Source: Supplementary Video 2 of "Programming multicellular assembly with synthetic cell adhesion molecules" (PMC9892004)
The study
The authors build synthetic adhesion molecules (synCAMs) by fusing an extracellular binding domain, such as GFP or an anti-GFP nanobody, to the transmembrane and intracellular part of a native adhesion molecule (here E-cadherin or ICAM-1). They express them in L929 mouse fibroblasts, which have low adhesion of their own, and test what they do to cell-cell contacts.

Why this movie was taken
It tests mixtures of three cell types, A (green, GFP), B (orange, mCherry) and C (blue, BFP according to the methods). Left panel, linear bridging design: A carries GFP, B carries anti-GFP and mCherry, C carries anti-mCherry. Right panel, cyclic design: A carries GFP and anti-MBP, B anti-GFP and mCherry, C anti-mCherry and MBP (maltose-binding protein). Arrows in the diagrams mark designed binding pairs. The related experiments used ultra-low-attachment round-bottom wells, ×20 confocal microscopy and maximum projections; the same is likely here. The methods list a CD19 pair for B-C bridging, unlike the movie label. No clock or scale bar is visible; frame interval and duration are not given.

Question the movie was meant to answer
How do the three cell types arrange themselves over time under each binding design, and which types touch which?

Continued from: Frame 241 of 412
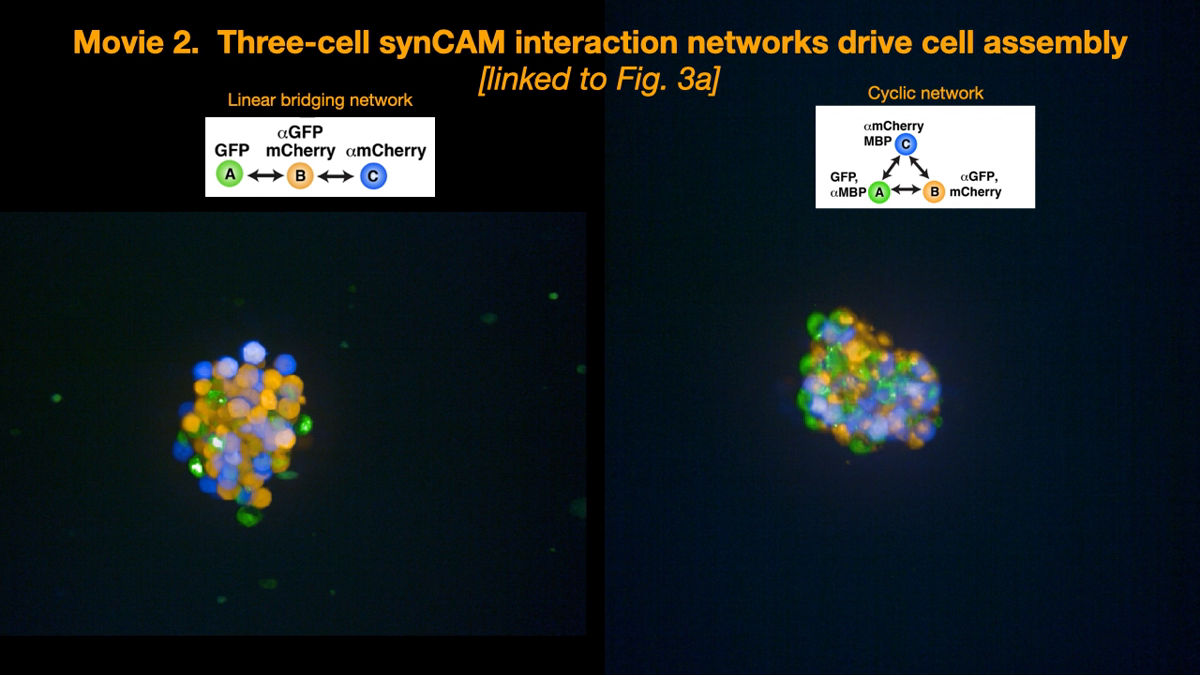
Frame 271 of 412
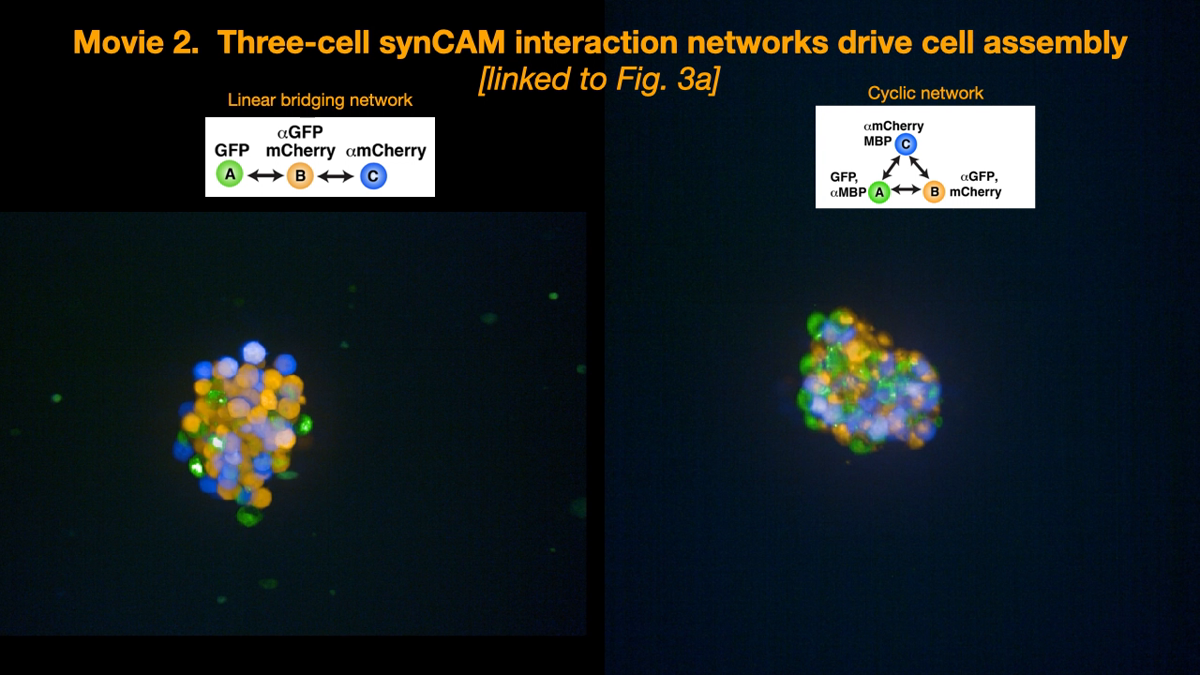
Neither aggregate visibly changes over this interval: every cell keeps its place, shape and brightness. Because both mixtures stop at once, and even the loose dim cells and specks around the linear mass stop drifting, the movie is probably holding a single image. The stillness therefore can't be read as the contacts having matured or the cells having stopped moving.

The arrangement reached is still informative. In the linear mixture, B cells fill much of the middle, while C cells cap one end and A cells lie mostly at the flanks, with one hanging from a terminal B. This fits B as the only shared partner, though many cells remain round and sorting is incomplete. In the cyclic mixture, all three types remain interspersed in a tighter-looking mass, as expected if any unlike neighbour can bind, although projection hides which individual contacts are real.

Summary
SynCAMs turn weakly adhesive fibroblasts into selective neighbours: nanobody-antigen binding joins unlike membranes, and the native adhesion tail probably lets actin widen and tension those contacts. The movie holds 25 images, each shown for ten frames, and the last stays on screen from frame 241. It has no clock, but Supplementary Videos 1 and 3 of the same paper state one hour per image; the same rate would make this about a day. At frame 1 both mixtures were mostly separate, round cells, though a few cyclic cells were already flattened together. By frames 11-21 the linear mixture formed a thin, branched network with flattened A-B and B-C faces, while the cyclic cells gathered into dense, mixed lobes. From frames 31 to 121 the linear network folded, opened at weak links and rejoined. Its lobe and core, joined by a B-C chain at frames 131-141, gained a second contact by frame 161 and merged by about frame 171. By frame 201 it was compact, with much of the middle occupied by B. The cyclic aggregate went from L to U to a compact mass that kept shrinking until about frame 161, then mostly turned as one body. Cortical tension probably drove compaction, with flow and tilt contributing.

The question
The movie answers this partly. In the linear design, B became the common neighbour. B-C pairs were near chance at frame 1 but about 1.4 times chance at frames 11-41, while A-C pairs fell below chance (4 counted, about 14 expected at frame 41). A-B pairs stayed near chance in number, but A cells sat flattened between B cells (frame 51), and B and C alternated in a chain (frame 141). At frame 241, A lay nearest the edge, B deepest, and C between, with C capping one end. Sorting was incomplete, and B was about half of the cells, which alone would favour B as a neighbour. In the cyclic design, A-C pairs were near chance (frames 21-31) and all three types lay at similar depths at the end, as expected if every unlike pair can bind. Projection hides individual contacts, and starting layouts differed. This movie has no non-binding control. In Supplementary Video 3, L929 cells lacking synCAM also collected around a P-cadherin cluster but stayed round and mostly outside it, so gathering alone does not show binding; flattening and neighbour choice are better evidence.

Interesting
1. The alternating B-C chain acted as a hinge, keeping its cell order while the core turned about 70 degrees (frames 131-141). Heterotypic bonds may bear load without exchanging partners. I am moderately confident in the order, less in the force. Pulling B-C pairs apart with micropipettes, with and without the intracellular tail, would test this.

2. GFP formed bands where A met B (frames 21-31) and bright spots among cyclic cells (frames 51-101). These could be synCAM trapped at contacts, internalised, or transferred to partners. The bands are fairly convincing; the spots could be overlap. Optical sections, photobleaching and a membrane dye would separate these possibilities.

3. B cells touching only B stayed round in early linear branches (frames 31-51), yet B later packed the middle. A and C partners may tie B cells together indirectly, leaving cells with only one kind of partner outside. In mixed embryoid bodies, less adhesive E-cadherin-null cells likewise end up around wild-type cells (PMC3925315). B's greater number or early trapping could also explain it, so this is speculative. Varying the A:B:C ratio and blocking actomyosin, with three-dimensional tracking, would test it.

